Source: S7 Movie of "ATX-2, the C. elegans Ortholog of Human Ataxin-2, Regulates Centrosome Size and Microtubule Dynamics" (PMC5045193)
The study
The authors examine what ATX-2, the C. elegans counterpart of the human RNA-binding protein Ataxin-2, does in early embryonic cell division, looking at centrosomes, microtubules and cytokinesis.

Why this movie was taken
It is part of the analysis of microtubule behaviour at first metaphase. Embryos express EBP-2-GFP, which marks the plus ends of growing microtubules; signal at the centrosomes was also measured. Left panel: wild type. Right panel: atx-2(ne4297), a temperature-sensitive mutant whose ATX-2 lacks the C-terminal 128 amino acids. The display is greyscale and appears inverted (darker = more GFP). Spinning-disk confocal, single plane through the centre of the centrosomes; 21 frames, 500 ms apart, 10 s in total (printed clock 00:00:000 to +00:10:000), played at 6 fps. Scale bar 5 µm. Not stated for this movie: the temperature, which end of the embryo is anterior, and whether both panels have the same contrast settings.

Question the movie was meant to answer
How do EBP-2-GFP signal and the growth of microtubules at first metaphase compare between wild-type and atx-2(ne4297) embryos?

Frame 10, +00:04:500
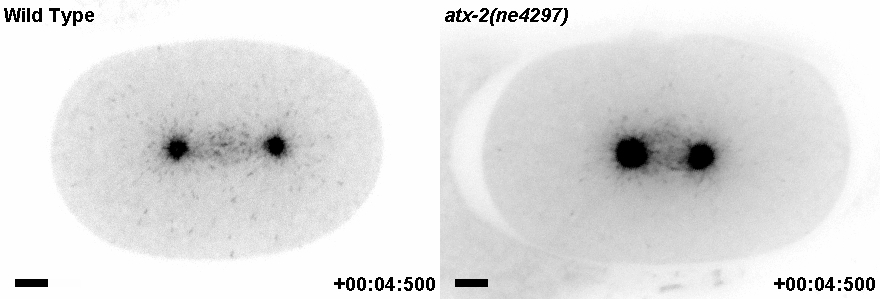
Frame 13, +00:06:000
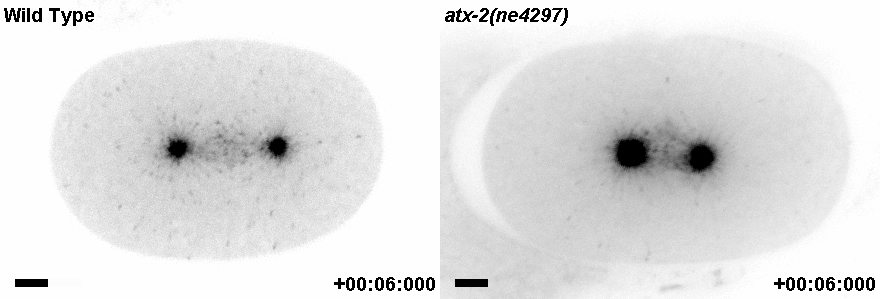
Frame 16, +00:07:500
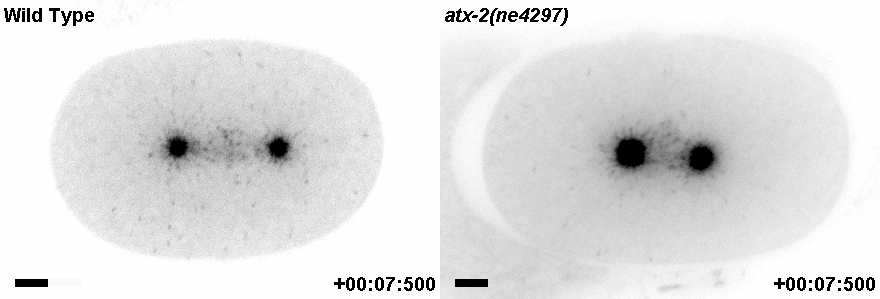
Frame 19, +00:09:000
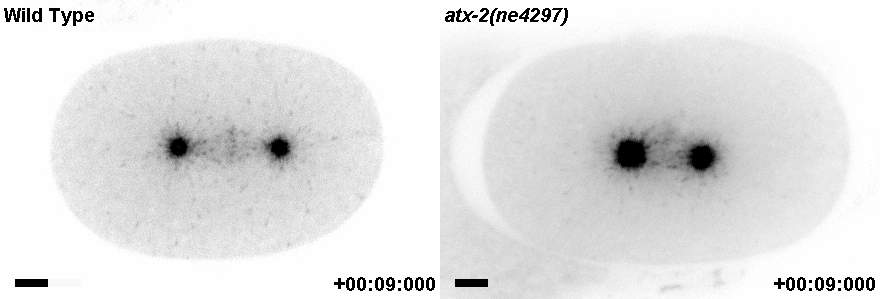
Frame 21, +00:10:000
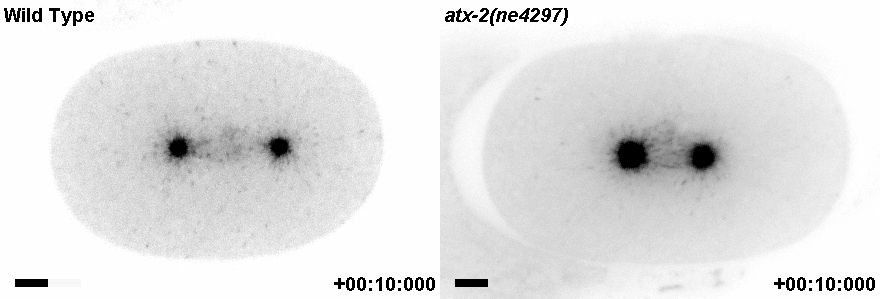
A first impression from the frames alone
The mutant spindle tilts by a few degrees and swings back within about 7 s. Seen in frames: the two mutant poles are almost level in frames 1-7. The smaller pole then shifts sideways while the larger pole moves slightly the opposite way, with the greatest tilt around frames 14-16, and they are nearly level again by frames 20-21. By eye this is roughly 3-4 degrees, or about half a micrometre of relative sideways pole movement. Opposite pole movements suggest rotation rather than stage drift. Established: sideways rocking in this embryo depends on cortical pulling on astral microtubules and is strongest around anaphase. Inference: even with few comets reaching the cortex, unbalanced forces still act on this spindle, or a single astral contact tugs one pole briefly. The notes treated the mutant spindle as still and possibly under-pulled, so this excursion qualifies that view. One swing is not an oscillation, and the cause is not visible.

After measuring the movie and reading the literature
Mutant spindle rocks, but so does wild type
In the one mutant worm embryo filmed, the division spindle really tilts by about three degrees and swings back within eight seconds, but the spindle in the one normal embryo beside it turns through a similar angle, so nothing here shows the swing to be special to the mutant.

What cannot be tested comes first: there is one mutant and one wild-type embryo, ten seconds each, no independent stage mark and no change of the forces. The cause of the swing is therefore untested.

The swing itself is real in the 1 of 1 mutant spindles filmed. The axis goes from 1.1 degrees at frame 6 to 4.3 at frame 15 and 1.5 at frame 21, with noise near 0.1 degree. The poles move in opposite directions. Debris beside the egg is still. The egg-rotation measure detects planted rotations, and the mutant egg turns by no more than about half a degree, unrelated to the spindle. An unsaturated-halo fit shows a similar swing.

The first reader did not mention the wild-type panel. That spindle turns 4.1 degrees in the same time, of which about 0.45 may be the egg itself, and then comes back 1.1. The total turn is thus not larger in the mutant. One measure does go the other way: over 0.5 to 4 s the mutant's squared angular change is 1.3 to 1.5 times higher, and its detrended angle varies twice as much. A shorter spindle turns more for the same pole shift, and in micrometres the mutant moves less. One embryo each cannot decide.

That forces still turn this spindle is supported. That they are cortical pulls, or a single contact, is not. A comet detector that recovered 373 of 417 planted median-brightness comets in the mutant, but only a quarter of dimmer ones, gave opposite signs in the two embryos; the wild-type sign suits a pull, but 7% of shifted controls do as well, and 40% in the mutant.

Published tracking finds metaphase angular fluctuation, rocking from anaphase onset, persistence of fluctuation after GPR-1/2 depletion, and more fluctuation after ZYG-9 depletion. I put ordinary fluctuation or the start of normal rocking at about 75%, and a looser hold in atx-2, as with ZYG-9 loss, at about 15%. Pure metaphase fluctuation is strained: in a simulation with an assumed spread, swings this large occur in 0 to 35% of windows. Both spindles lengthen by 0.6 micrometres, so early anaphase is possible.

The source paper shows comet counts, signal and stills, not angle over time. None of the 3 other movies opened can resolve seconds. The authors' full 30-s recordings of many embryos would give the fair test. What is new is small: one atx-2 spindle also rocks.

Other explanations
1) Less stable orientation in atx-2 because microtubules are short and slow, as in zyg-9(RNAi): about 15%. For: mutant short-lag mobility 1.3-1.5 times wild type, detrended SD doubled; half the cortical arrivals; zyg-9(RNAi) raises transverse fluctuation 75%, angular 73% (p>0.05). A shorter spindle also turns more for the same pole shift. Against: total range and micrometre displacement are not larger; n=1 vs 1. 2) One astral contact tugging one pole: about 7%. Test run, uninformative: comet detector recovered 373 of 417 planted comets of median brightness in the mutant and 378 of 406 in wild type, but only 102 of 411 and 125 of 411 at 0.7 of median. Comet imbalance near the cortex relates to rotation at 2-s lag with r=-0.87 in the mutant (opposite to a pull on that side) and +0.71 in wild type (consistent with pull); under circular shifts 40% and 7% of nulls do as well. The wild-type value goes slightly for a pull; neither is secure. Cortical pulling in general is not excluded and may drive the best explanation. 3) Stage or egg motion, or saturated-outline artefact: under 2%. 4) Out-of-plane tilt alone: about 1%; poles move oppositely in plane and length rises smoothly.

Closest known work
Nearest: PMC5071606 (opened in passages). Same: tracked angle of the one-cell spindle, small metaphase fluctuations, rocking from anaphase onset; gpr-1/2(RNAi) abolishes oscillations but fluctuations persist at about 48% power; zyg-9(RNAi), slower growth and 31% fewer cortical arrivals, increases fluctuation. Differs: not atx-2. Left as new: only that one atx-2(ne4297) spindle also rotates on the scale of seconds. PMC13340844 (opened in passages): ZYG-8 loss exaggerates pole oscillations; different gene. PMC12426773 (opened in passages): atx-2(b261) spindles often transverse and posterior; no second-scale rocking in passages read. PMC5045193: source.

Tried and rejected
Drift, egg rotation (calibrated), saturation fading. Comet imbalance as driver: calibrated on planted comets; signs disagree between panels and neither beats a shift null securely. Slow-fluctuation simulation: indicative only, and unfavourable at smaller SD. Other movies: sampling too coarse. An equal-at-5-s comparison in my first draft was one lag of several; all lags are now given.

